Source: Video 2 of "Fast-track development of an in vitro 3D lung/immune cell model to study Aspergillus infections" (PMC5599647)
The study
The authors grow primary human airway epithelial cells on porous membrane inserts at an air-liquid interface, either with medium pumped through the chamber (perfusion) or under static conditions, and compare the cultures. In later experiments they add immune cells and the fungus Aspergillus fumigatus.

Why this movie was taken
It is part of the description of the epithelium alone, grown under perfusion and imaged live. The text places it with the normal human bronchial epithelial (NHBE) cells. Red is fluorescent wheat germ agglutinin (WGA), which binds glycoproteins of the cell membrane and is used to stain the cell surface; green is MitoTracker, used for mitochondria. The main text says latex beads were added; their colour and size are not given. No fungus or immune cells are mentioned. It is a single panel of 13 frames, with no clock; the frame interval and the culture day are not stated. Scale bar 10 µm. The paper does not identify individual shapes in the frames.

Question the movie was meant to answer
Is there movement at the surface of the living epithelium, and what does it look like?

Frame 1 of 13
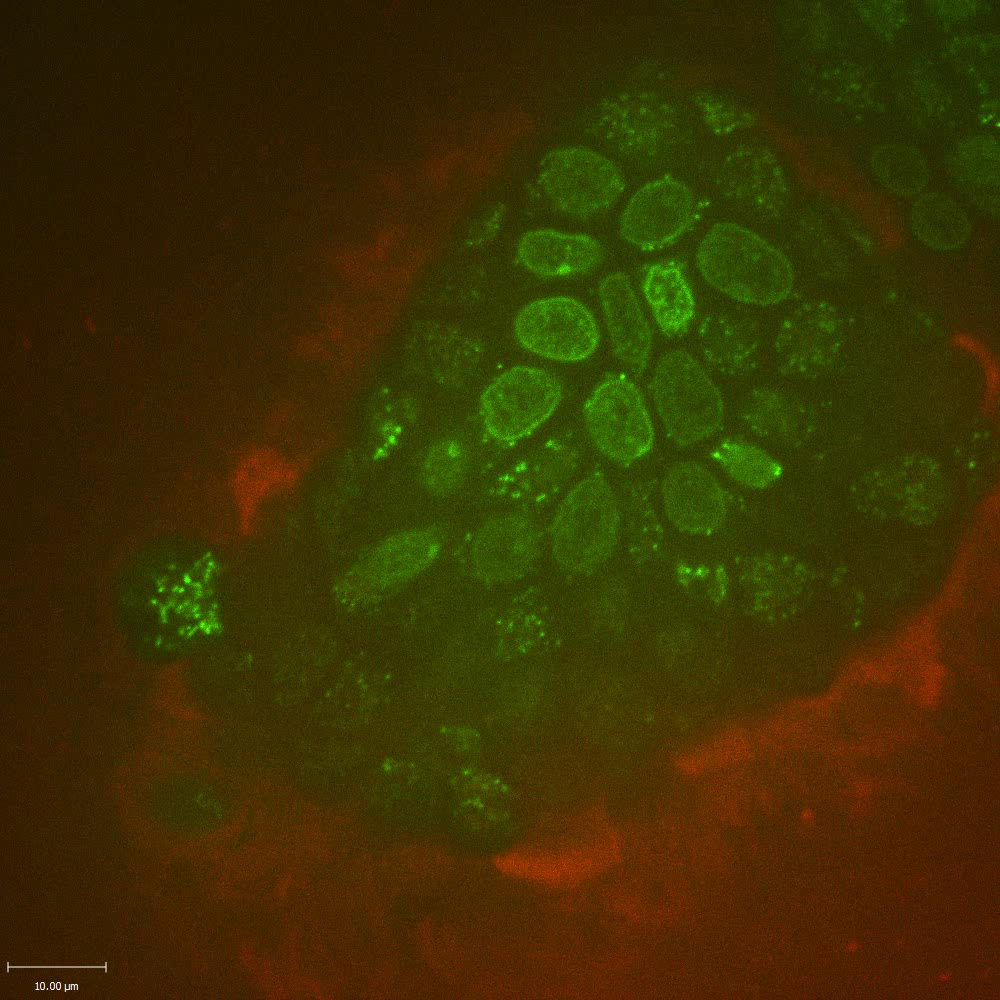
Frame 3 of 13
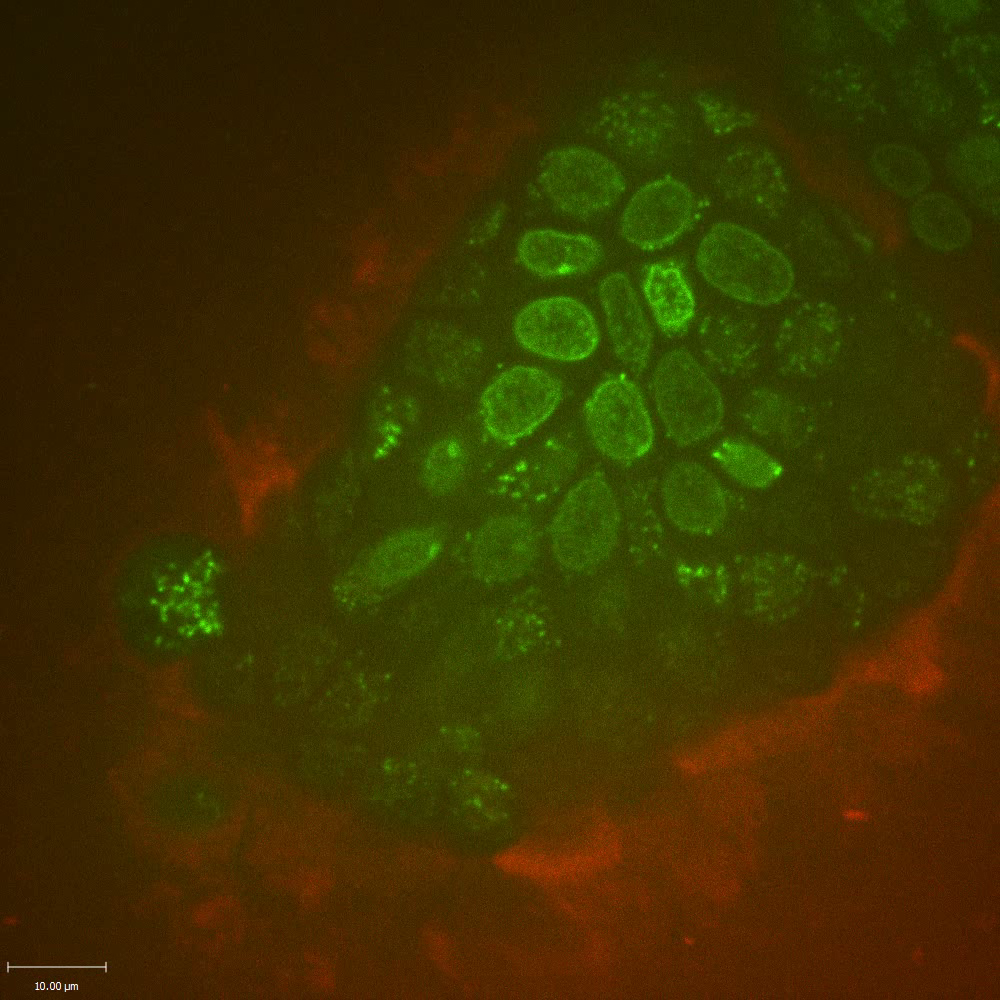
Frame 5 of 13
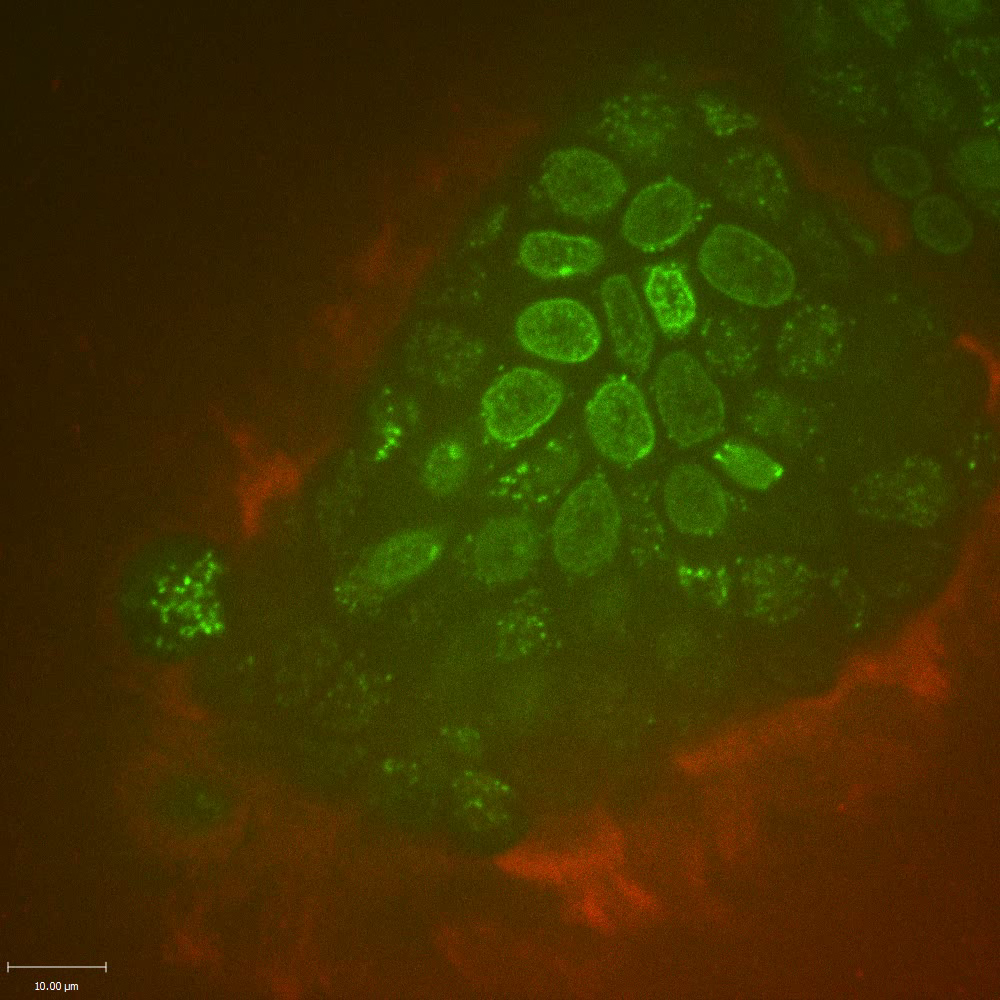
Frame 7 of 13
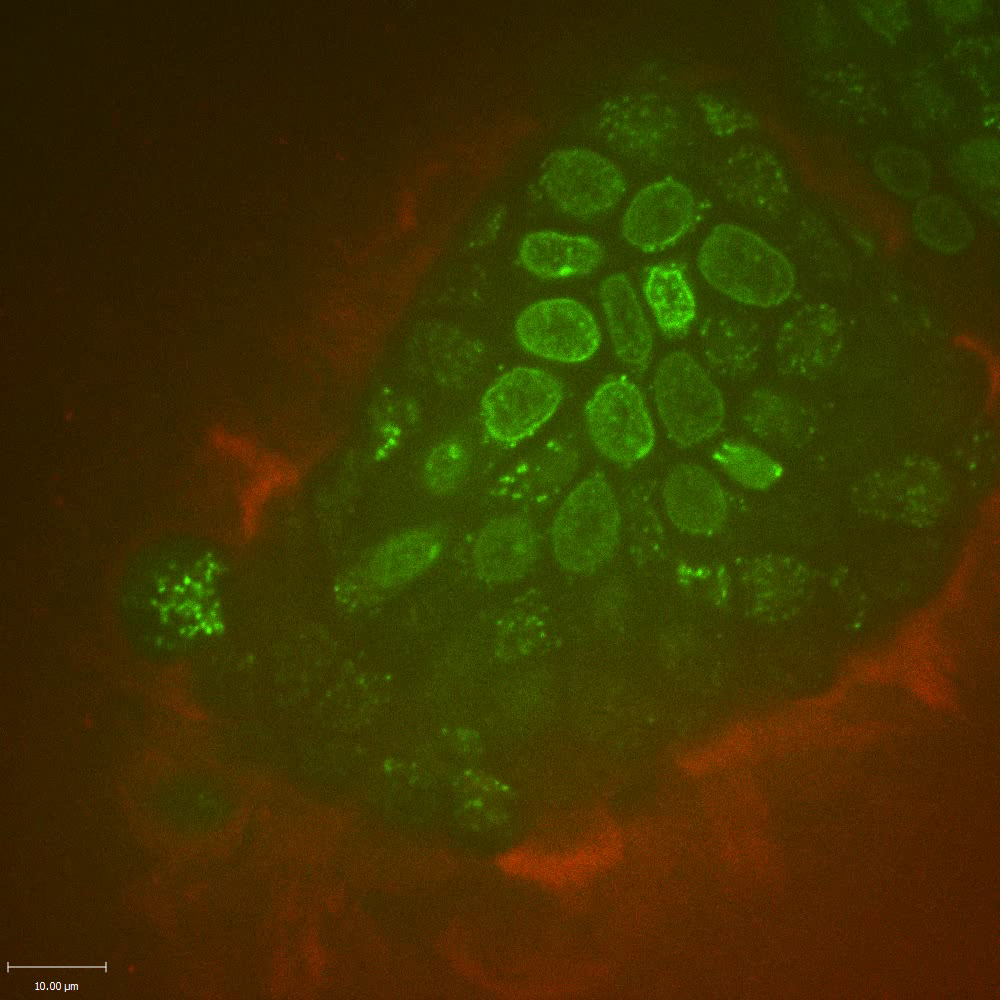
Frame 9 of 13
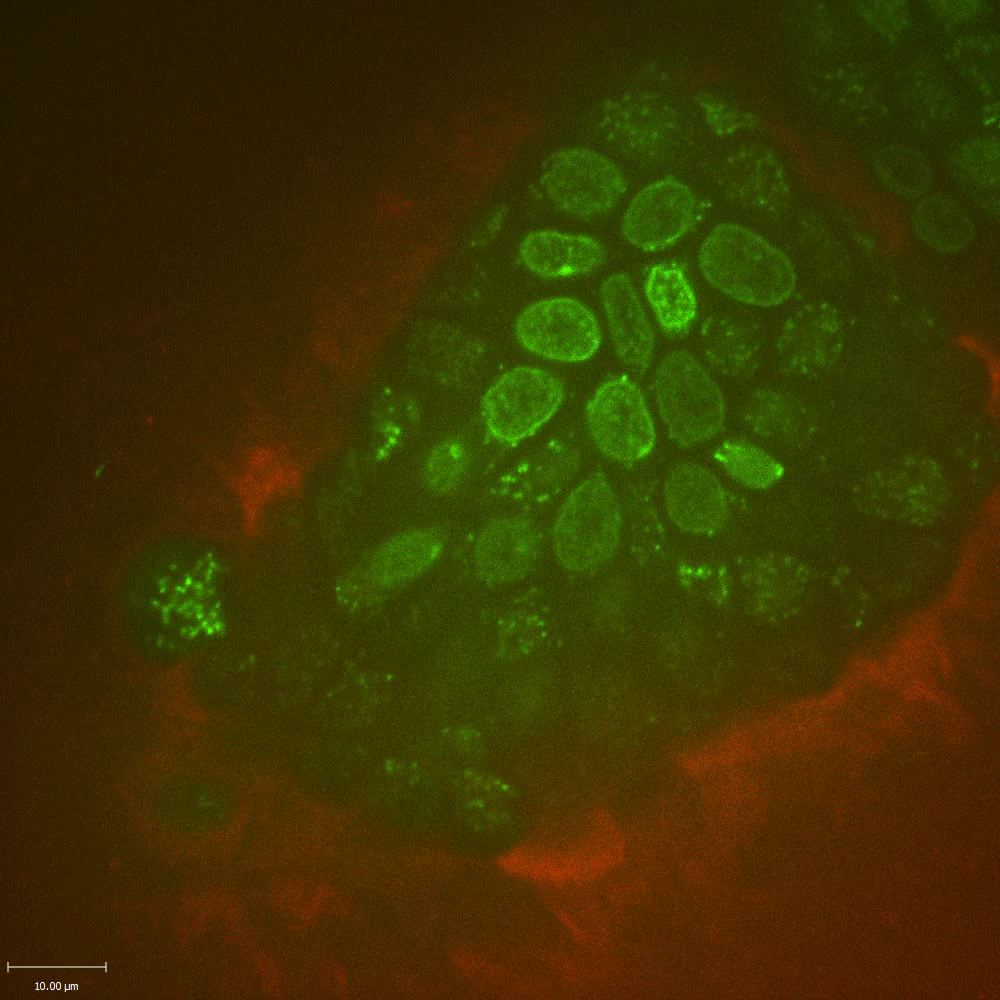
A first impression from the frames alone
The two-frame alternation of this tuft flips parity around frames 7-9, like a phase slip. Seen: the tuft is a wedge with an outward foot in frames 1, 3, 5 and 7 and thin strands in 2, 4 and 6. Frame 8 breaks the pattern with a broad shape that has no foot. Thin or splayed poses then fall on odd frames (9, 11, and 13 more weakly) and wedges on even frames (10, 12). The earlier notes recorded the alternation but not the flip. Known: a regular beat sampled slowly can alias to an alternation, and if the beat is slightly off an exact ratio to the frame rate, the parity drifts and flips. Inference: this may be a nearly regular ciliary beat drifting against the frame clock. A real pause or phase slip of the bundle around frame 8 is the alternative. Thirteen frames and poses sorted by eye make this suggestive only.

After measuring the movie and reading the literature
One ciliary tuft alternates, then swaps order
In 1 of 6 moving tufts measured in this clip, beating cilia alternate between two shapes from frame to frame and swap order once near frame 9; steady beating filmed too slowly would do this, but the 13 frames cannot tell it from a real hiccup in the beat.

The red tufts at the rim of this living airway cluster are most likely cilia: they carry WGA, project from the edge and change shape in every frame, and the paper presents the clip as cilia movement. The first reader saw one tuft on the right flank take two shapes in turn and then reverse the order.

The observation holds for 1 of 6 moving tufts measured. The outward foot is bright in frames 1, 3, 5 and 7, dim in 2, 4, 6 and 8, then bright in 10 and 12 and dim in 11 and 13. The zigzag exceeds chance (p=0.001 in the reader's chosen region), survives registration, and is absent from four still or background controls. One detail changes: frame 8 fits the early series, and frame 9 is the intermediate pose.

Its cause is undecided. The test that would settle it, fast imaging, cannot be run, and the file gives no frame interval. A steady beat at an apparent 0.45 cycle per frame, sampled too slowly, would drift through such a reversal by itself. With a somewhat square waveform it predicts held-out poses as well as a model with a sudden flip (Q2 0.412 against 0.407). A pure sine does worse than the flip, and foot intensity favours the flip in nine of nine boxes, modestly. Thirteen frames separate the two only when noise is low. I prefer undersampling at about 55%, because it needs no extra event, and leave about 35% for a real slip, pause or rate change. An earlier argument, that frame 1 matches 12 and frame 2 matches 13, is withdrawn: both models expect it.

Other tufts set limits. The bottom tuft follows a different apparent cycle, about 6.5 frames, so the whole image is not flickering. But only 3 of 6 tufts show a supported period, and the upper-left one alternates without a clear flip. In perfused Video 1a one site alternates with opposite parity early and late, though its poses are blurred. Static Video 1b barely moves and is no test.

The paper reports cilia movement but no rate or timing in the text, Methods, Fig. 1 and Fig. S1 examined. Undersampling of cilia is documented. WGA-stained human cilia at about 12 Hz were filmed at 125 fps, and real slips are described between algal flagella, as loss of synchrony.

The lesson is practical: the rhythm of this tuft cannot be read as its beat rate. Novelty is low, whichever cause is right for the common reading; a real slip remains only a possibility.

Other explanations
(a) Real phase slip, brief pause or change of rate near frame 9, about 35%. For: foot AICc and better than a pure sine. Against: ties with a squarish steady beat (Q2 0.407 against 0.412, r 0.958 against 0.960; main pose AICc -6.0 against -6.2), and needs an extra event. Simulation: the AICc comparison is right about 86% of the time at low noise, but finds a true steady beat only 49% of the time at higher noise and leans towards slip. (b) Irregular motion alternating by luck, about 8%: p 0.001-0.008 before allowing for choice of tuft. (c) Camera, codec or stage-jitter artefact, about 2%: still controls do not alternate, another tuft differs, and the effect survives registration. (d) Medium flow or beads moving the tuft, below 2%: bright specks pass, but no link to pose was tested.

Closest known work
Nearest: PMC9178357 (opened in passages): down-sampled movies of motile cilia give too low a beat frequency. Same: undersampled cilia mislead. Differs: 30-300 fps mouse tissue, and no parity flip in the passages read. PMC7468155 (passages): WGA-stained human tracheal cilia at about 12 Hz filmed at 125 fps; same label, properly sampled. PMC9940908 (passages): patches of different beat frequency in zebrafish nose; same kind of local difference, other animal. PMC3973360 (passages): real phase slips in Chlamydomonas are a loss of synchrony between two flagella in which one briefly beats about 30% faster; only an analogy for rival (a). PMC10394421 and PMC3607980 (passages): at least about 80 and 120 fps for cilia. Left as new: only this one parity change in one tuft, of undecided cause.

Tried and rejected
Results against or weakening my reading: steady period not supported in 3 of 6 tufts after registration (left p=0.37, lower-left p=0.076, lower-middle p=0.070). Pure sine loses to the flip model. Permutation p for steady fits is unreliable at low frequency: still tissue (f 0.10) and dark corner (f 0.105) give p<=0.002 with Q2 of 0.00 and -0.04, so I rely on Q2 as well as p. Upper left alternates (vN 2.73, p<0.002) but the flip adds almost nothing (Q2 0.132 against 0.114); lower left also tends to alternate (vN 2.40, p<0.002) without a supported period or flip. Second harmonic: not justified. Global flicker, duplicates, focus steps: none. An alternating speck in Video 1a has no simple parity history. Withdrawn: the recurrence of frames 1-12 and 2-13 as evidence for steady beating. A check returned nothing and was rerun as a check.

